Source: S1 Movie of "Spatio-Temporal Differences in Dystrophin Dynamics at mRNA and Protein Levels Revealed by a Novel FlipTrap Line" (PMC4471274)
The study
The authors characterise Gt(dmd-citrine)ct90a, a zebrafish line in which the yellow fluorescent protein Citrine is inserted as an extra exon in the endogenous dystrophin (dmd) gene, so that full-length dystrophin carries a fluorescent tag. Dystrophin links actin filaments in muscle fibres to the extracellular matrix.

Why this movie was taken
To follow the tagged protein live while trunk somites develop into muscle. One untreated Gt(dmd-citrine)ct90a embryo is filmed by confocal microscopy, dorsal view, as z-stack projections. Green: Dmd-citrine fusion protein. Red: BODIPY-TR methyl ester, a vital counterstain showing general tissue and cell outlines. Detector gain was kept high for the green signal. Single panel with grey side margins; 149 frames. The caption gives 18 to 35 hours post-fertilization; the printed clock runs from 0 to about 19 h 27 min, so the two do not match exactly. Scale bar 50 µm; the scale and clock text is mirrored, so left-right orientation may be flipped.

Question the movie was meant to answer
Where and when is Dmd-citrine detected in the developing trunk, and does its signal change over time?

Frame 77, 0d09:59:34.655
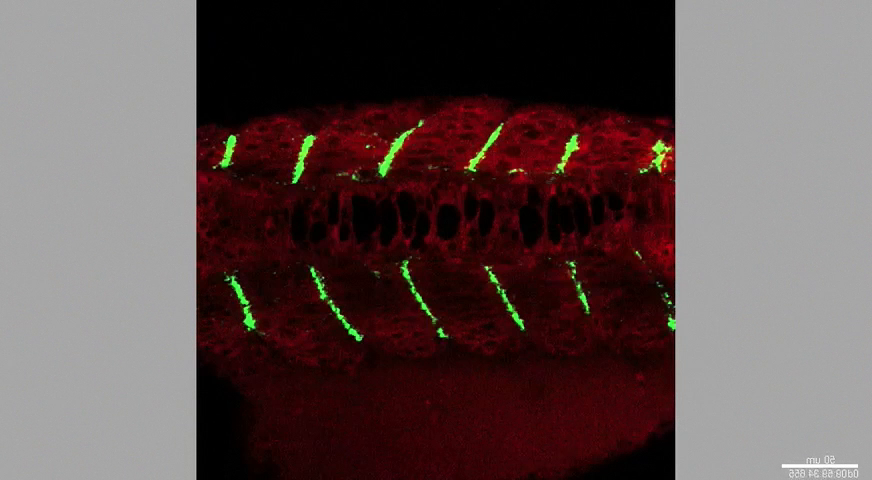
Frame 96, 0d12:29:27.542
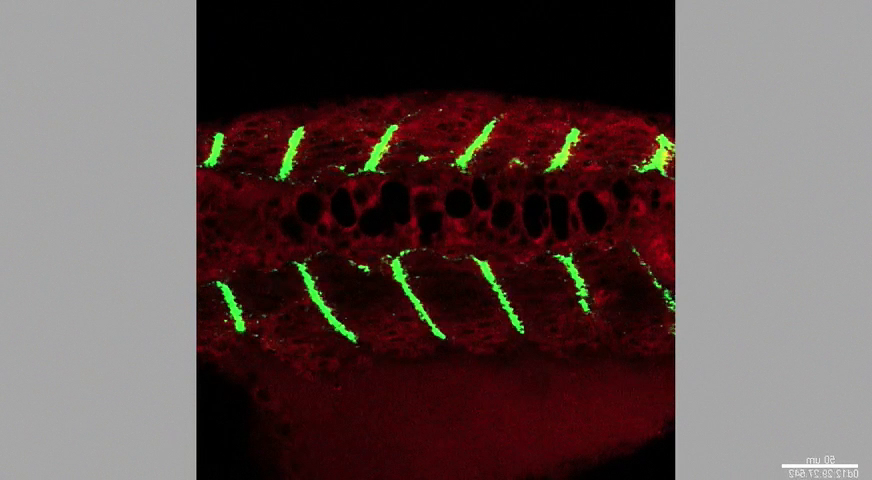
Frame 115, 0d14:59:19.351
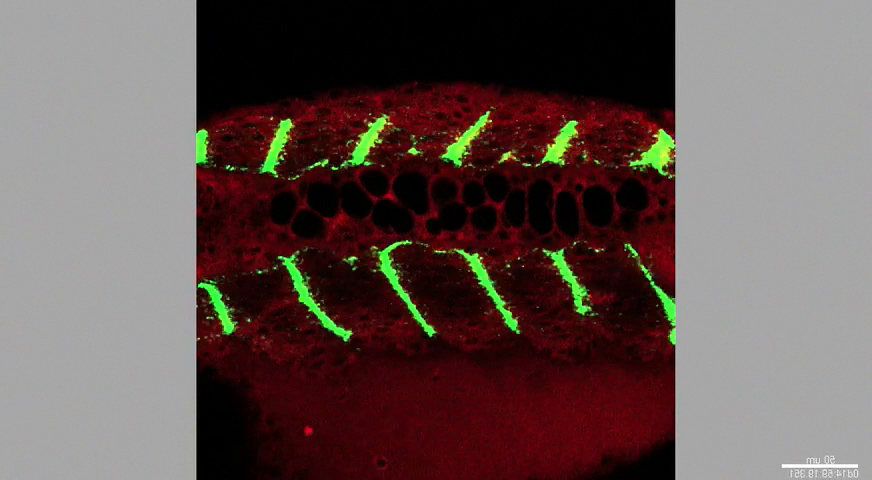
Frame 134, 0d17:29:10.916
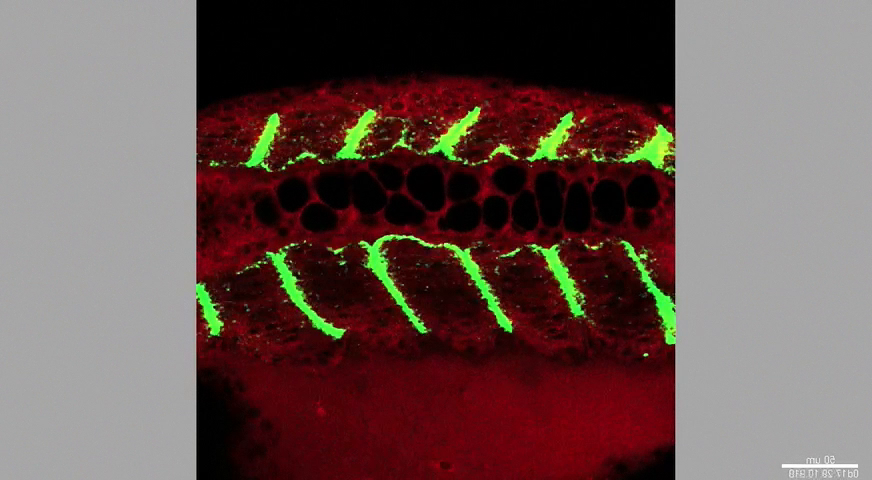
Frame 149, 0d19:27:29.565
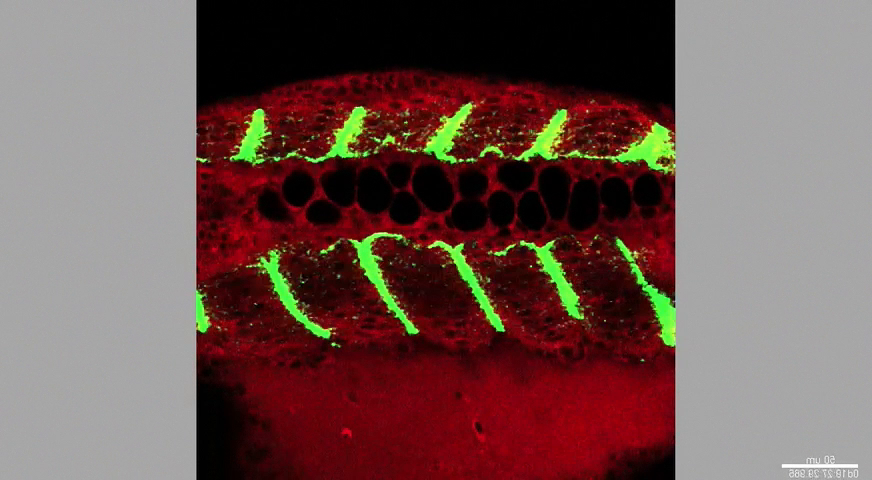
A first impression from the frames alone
The medial dystrophin lining builds up on an interface that is sliding. Seen: Citrine joins into a lining along the medial muscle edge while recognisable notochord vacuoles move toward the presumed posterior end relative to the segment borders, by about 50 µm over this period in the earlier notes. The oblique tilt of the borders looks nearly constant by eye, and the band ends are not consistently bent in the slip direction: one yolk-side band hooks that way, while others have tails the opposite way. Known: dystrophin links actin to matrix through dystroglycan. Inference: the lining cannot be a rigid anchor between muscle and notochord sheath. The slip plane probably lies between the muscle basement membrane and the sheath, or the links turn over faster than the slip. Dystrophin might be recruited by shear at this surface, or merely by laminin there. This qualifies the earlier reading of stable attachment to perinotochordal matrix.

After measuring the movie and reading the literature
Dystrophin lines muscle where the notochord slides past
In one live zebrafish embryo, dystrophin builds a patchy lining on the inner edge of the trunk muscle while the notochord slides tailward past it by about 25 to 55 micrometres; where its motion can be read the lining goes with the muscle, and the sliding began before the lining appeared.

What could not be tested comes first. There is one embryo and one movie, with no matrix label, bleaching test, block of vacuole growth or full z-stack. The cause of the lining, the layer that yields and the turnover of links stay open.

What is seen is that the notochord slides tailward between the two muscle blocks while dystrophin gathers along the muscle edges facing it. With the borders excluded, tissue on the muscle side moves headward and tissue on the notochord side moves tailward in 18 of 18 windows, covering six intervals and three times. The slip is about 5-9 µm/h in the anterior half and 1-5 further back. It adds up to about 55 µm in front and 26 behind, so the earlier 'about 50 µm' fits only the front.

The lining grows in all six intervals. It is specific to the medial edge in the three yolk-side ones, where coverage reaches 35-65% at the end (peak 90%) and deeper muscle stays nearly dark. On the other side signal inside the muscle rises too, against the first reader's view that it is clearest there. High gain and saturation make these areas, not amounts.

From frame 95 the reversal lies within about 5 µm of the lining. The lining's own texture fits headward motion in 15 of 18 windows; three cannot be read, and only ten of the fifteen win by a fair margin. The strongest stretch, yolk-side interval 2, cannot be read while it builds up. So the lining most likely rides with the muscle, and a rigid bond through to the notochord is unlikely in the anterior half. That the yielding layer is between muscle basement layer and notochord sheath is inference. Turnover cannot be judged, since membrane protein would ride with the muscle either way.

Recruitment by shear is not supported. Anterior slip ran for hours before any yolk-side lining, and coverage does not follow slip between intervals; three intervals per side cannot exclude it. A fold of the V-shaped septum remains a serious rival.

Notochord sliding past somites, weaker posteriorly and driven by vacuole expansion, is published (PMC8327291). The same line has been bleached at fibre tips (PMC4601390). The source paper, all six figures viewed, puts the protein at the myosepta and attributes band shift to tissue movement or growth; it describes neither lining nor sliding. S3 Fig could not be seen. What is left as new is modest: dystrophin accumulating on the muscle side of a known sliding interface.

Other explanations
1. Medial fold or tangential cut of the V-shaped septum. For: arches join neighbouring borders, one view only. Against: isolated clumps appear mid-interval. About 35%.

2. Shear recruits dystrophin. For: the lining lies at the slip zone and yolk-side interval 2 grows during the fastest slip (frames 95-113). Against: anterior slip of 3.5-5 µm/h ran for hours with no yolk-side lining; neighbouring intervals with similar slip end at 0.35 and 0.65 (peak 0.90), and the slower posterior one reaches 0.55. Three intervals per side are too few for a correlation. Not supported, not excluded; about 10%.

3. Links turn over faster than the slip. Untested: membrane protein would move with the muscle whether or not it exchanges. About 15%.

4. Slip is a focus or section artefact. Against: reversal in 18 of 18 windows on both sides, and 7 of 7 vacuole tracks. True 3D tracking was not possible. About 5%.

5. Gain or threshold makes the lining. Yolk-side deep muscle stays near zero, so its place is real; how much of the rise is signal crossing a threshold is unknown. On the other side a general rise inside the muscle contributes.

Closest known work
Nearest: PMC8327291 (McLaren and Steventon 2021; opened). Same: anterior vacuolated notochord cells move posteriorly relative to somites, less so further back, driven by vacuole expansion. What is left as new: where the slip sits relative to dystrophin, and that a dystrophin lining forms beside it.

PMC4601390 (eLife 2015; opened): FRAP, including line ct90a, shows stable and rapidly exchanging bound dystrophin at fibre tips. My word search found no notochord-facing lining.

PMC7108867 (Guillon 2020; opened): fibronectin between paraxial mesoderm and neural tube remodels where shear is highest. Similar idea to the shear proposal, different protein, tissue pair and stage.

PMC4852425 (opened): laminin, fibronectin and beta-dystroglycan at zebrafish muscle-tendon junctions; no notochord-facing lining found by word search.

PMC6925982 (myotome shape and inter-tissue friction): not in the open collection; a lead only.

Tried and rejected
My earlier count of 17 of 18 windows for lining motion is withdrawn: fixed windows let the drifting bands enter. Redone with bands excluded it is 15 of 18, with smaller margins. Fixed-strip tracking gave poor correlation in intervals 2 and 3, including meaningless tailward values of +6.2 (correlation 0.13) and +2.8 (0.36). The upper fixed strip lost the lining as muscle drifted. Vacuole segmentation gave only 7 long tracks. Shear recruitment was not supported. Ten searches found no report of the lining, but reach only open titles and abstracts.

